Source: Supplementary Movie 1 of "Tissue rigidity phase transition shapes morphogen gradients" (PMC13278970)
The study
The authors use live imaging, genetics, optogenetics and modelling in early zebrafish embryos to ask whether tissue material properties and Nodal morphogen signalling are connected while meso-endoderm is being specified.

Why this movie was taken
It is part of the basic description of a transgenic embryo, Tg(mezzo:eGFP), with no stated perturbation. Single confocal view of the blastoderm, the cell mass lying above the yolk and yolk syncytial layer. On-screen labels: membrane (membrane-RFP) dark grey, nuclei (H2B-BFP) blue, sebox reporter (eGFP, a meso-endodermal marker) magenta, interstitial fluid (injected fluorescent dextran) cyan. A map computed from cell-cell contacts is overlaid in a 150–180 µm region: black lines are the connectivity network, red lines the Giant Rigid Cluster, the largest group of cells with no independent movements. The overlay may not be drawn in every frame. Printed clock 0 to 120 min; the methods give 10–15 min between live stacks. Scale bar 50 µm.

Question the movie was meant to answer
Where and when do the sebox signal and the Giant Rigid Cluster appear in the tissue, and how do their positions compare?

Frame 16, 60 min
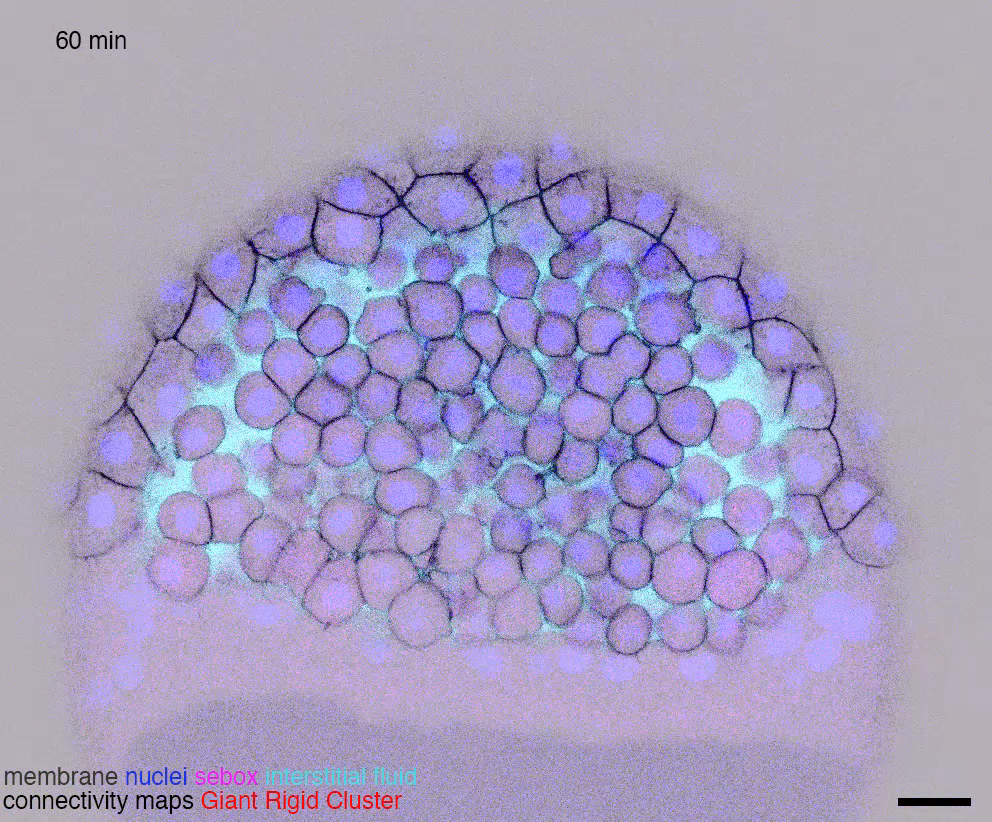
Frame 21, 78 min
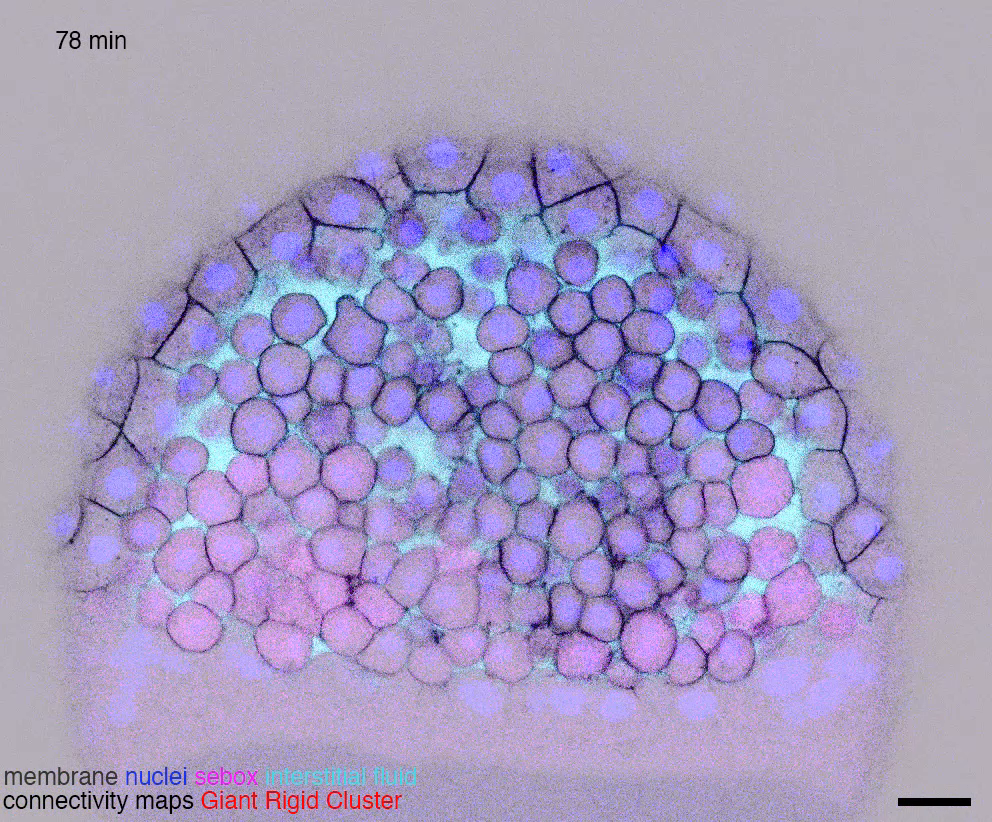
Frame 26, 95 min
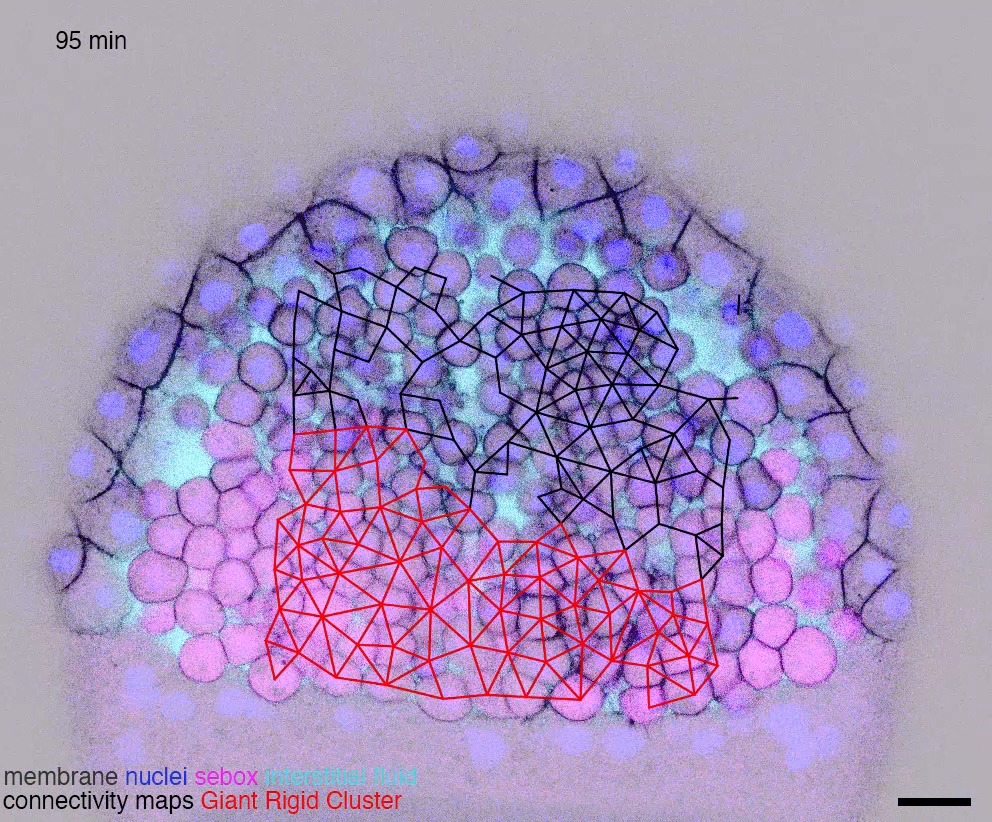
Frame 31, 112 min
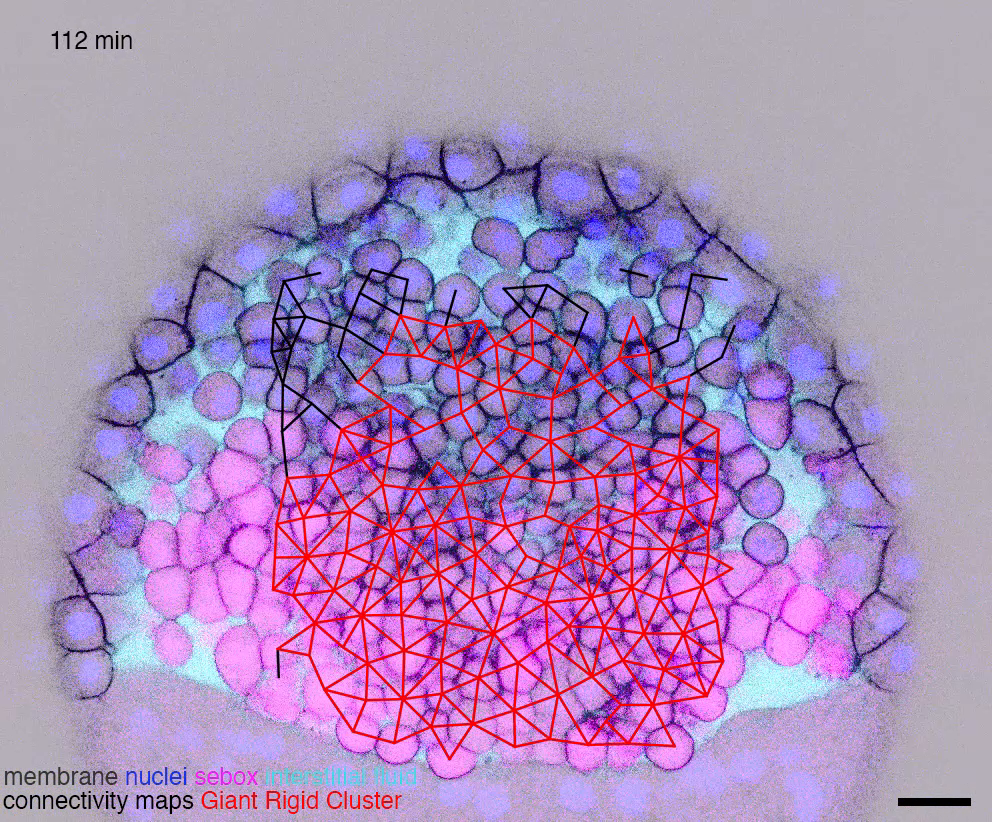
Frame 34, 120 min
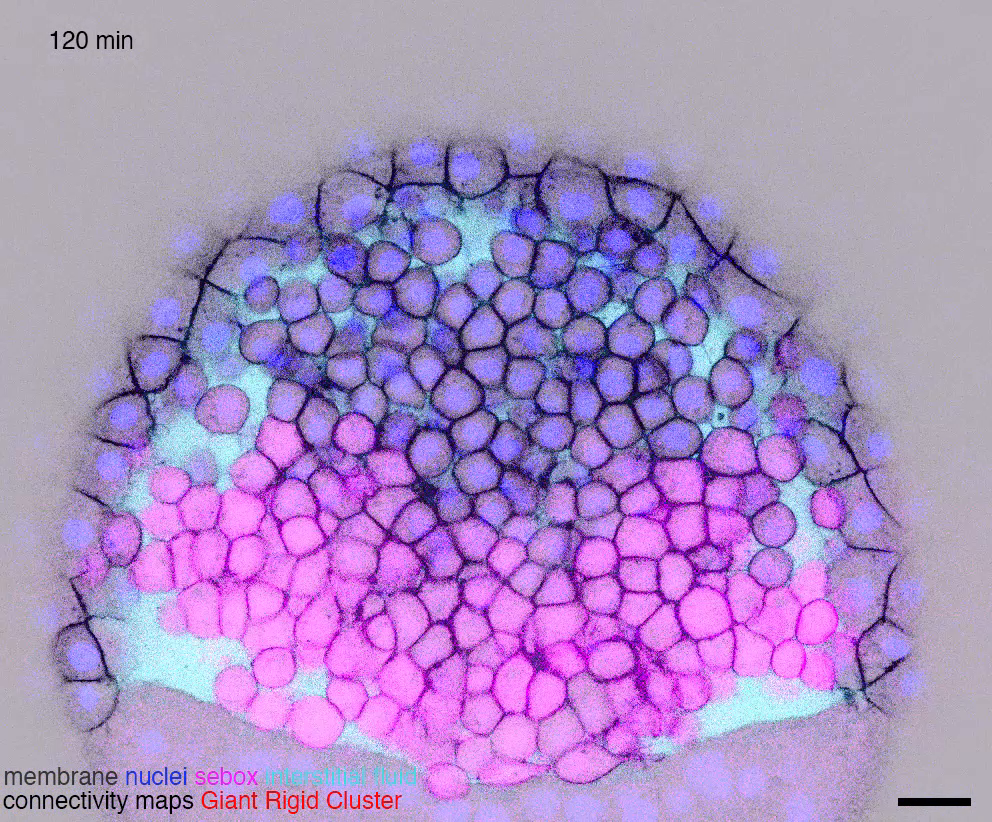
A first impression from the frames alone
The more densely linked rigid lobe brightens late. Seen: at 70 min this lobe has the tighter mesh, yet at 78 min its sharply outlined cells carry little reporter while cells at similar distance from the YSL on both flanks are clearly positive. It brightens through 86-95 min, still unevenly. Membranes here are crisp, so depth loss is a weaker explanation than for the faint central cells beside the YSL. Inference: close packing is not sufficient for an early reporter response. It might restrict ligand passage, or these cells may lie farther from the main source or have started later.

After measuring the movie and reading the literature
One margin patch lights up minutes later
In one zebrafish embryo, cells a few rows above the yolk on one side switched on a meso-endoderm reporter roughly ten minutes later than matching cells on the other side, but the cell network drawn there is not actually denser, so tight packing is not shown to be the reason.

Three tests this finding needs cannot be run on the movie: true distance of each cell from the yolk syncytial layer in 3D, Nodal activity in the same cells, and following cells between stacks. The cause therefore stays open, and all counts come from one embryo and one plane.

Nodal from the yolk syncytial layer switches on meso-endoderm genes in the nearest blastoderm cells, and the source paper argues that the responding tissue stiffens and then limits Nodal spread. The first reader saw a patch right of centre, drawn as rigid at 70 min yet poor in reporter at 78 min, and suggested that dense linkage might hold back the response.

The late brightening is there. At 78 min, 25-100 um from the yolk, 3 of 13 right-lobe cells are positive against 9 of 10 left-lobe cells (p=0.003). The medians hold when region borders move, though the lowest cut-off gives 6 of 13 against 9 of 10, p=0.074. Before onset the sides are equal; afterwards the right trails by about one imaging interval. At 86 min the difference is no longer secure (8 of 14 against 9 of 11, p=0.23). Only upper tiers are late: yolk-touching cells on the right are positive, 3 of 3.

The denser mesh is not confirmed. The two lobes have the same contacts per cell (4.15 right, 4.22 left), node density and edge length. The right lobe is larger, more darkly outlined and fuller at its lowest edge. Clean images show slightly more contacts on the right at 78 min and fewer at 86 min, and contact number does not predict reporter within either lobe. Packing as the cause is unsupported, not excluded. That rigid tissue need not yet express the reporter is already plotted by the authors.

Simple depth loss is unlikely, because membrane and nuclear signals are stronger where the reporter is weak. The same asymmetry suggests a tilted plane (inference), which would make in-plane distance misleading. Tilt plus ordinary lateral variation is my preferred account; a local delay in source or responsiveness is possible.

I also asked whether rigid and reporter fronts vary together sideways. They agree weakly at 95 min (rho 0.38-0.52, not significant) and are opposed at 112 min (-0.70, -0.76), so I drop that idea.

All eight figures were opened; none compares sides of one embryo. The nearest other opened paper, PMC7615190, already describes uneven Smad2 activity among cells of the same tiers. What is left as new is a patch-scale lag, seen once.

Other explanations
1. Tight packing restricts ligand passage (first reader; also the source paper's general mechanism). For: slightly more contacts and fewer gaps on the right at 78 min. Against: drawn network equal at 70 min; contact number does not predict reporter within the right lobe (rho 0.01, 0.18) or left (-0.17, -0.03), nor after adjusting for distance and side position (-0.19, p=0.24; +0.26, p=0.09); at 60 min the right looked more open (gap 0.14 against 0.03; left dextran may be depth-dimmed). About 0.10.
2. Weaker or later local Nodal source or responsiveness. For: lag beyond tier 1. Against: tier 1 on time. Untested. About 0.18.
3. Depth loss of eGFP. Against: red and blue signals are stronger where eGFP is weak. About 0.03.
4. Display mixing of membrane or nuclear colour. Against: equal left/right before onset despite the same nuclear asymmetry; animal-side cells equal; an R/G ratio agrees at 78 min (p=0.005) though only marginally at 86 (p=0.067). About 0.04.
5. Different cells entering the plane, or recent division. For: right cells smaller (718 against 915 um2). Not tracked. About 0.05 as sole cause.

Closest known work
PMC13278970 (source, opened): same movie; reports the axial relation of GRC and sebox and that closing gaps limits Nodal range; no within-embryo lateral comparison found.
PMC7615190 (opened, keyword passages): nearest other paper. Considerable variation in nuclear P-Smad2 among cells of the first two margin tiers, also with GFP-Smad2, independent of depth, attributed to heterogeneous responsiveness. Same: uneven response at similar distance. Differs: fixed tissue, cell-by-cell, no rigidity map.
PMC8266389 (keyword hits only in its reference list): abstract says co-receptor expression shapes the Nodal pattern; not a test.
PMC9569377 and PMC8055543 (search abstracts only): hindered Nodal/Lefty movement at cell-cell interfaces; rigidity percolation in the blastoderm. No reporter timing seen.
Left as new: only a patch-scale lag of about one imaging interval in one embryo.

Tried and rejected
Lateral coupling of rigid and reporter fronts: weak and non-significant at 95 min, opposite at 112 min, so dropped. Depth loss and display mixing: tested with other channels, pre-onset and animal-side controls, and an R/G ratio. Contact number, gaps and cell area as predictors: contacts and gaps fail; area weak (partial rho 0.35 and 0.32) and inconsistent within lobes. Partial correlations with membrane and nuclear measures set aside because sebox colour alters those measures. Black-line count failed (zero everywhere), not used. Segmentation was checked by eye only, not hand-corrected. Contacts at 52-70 min predicting later eGFP could not be tested: cells cannot be followed. Wild-type Smad2 strip unusable for the lateral question.

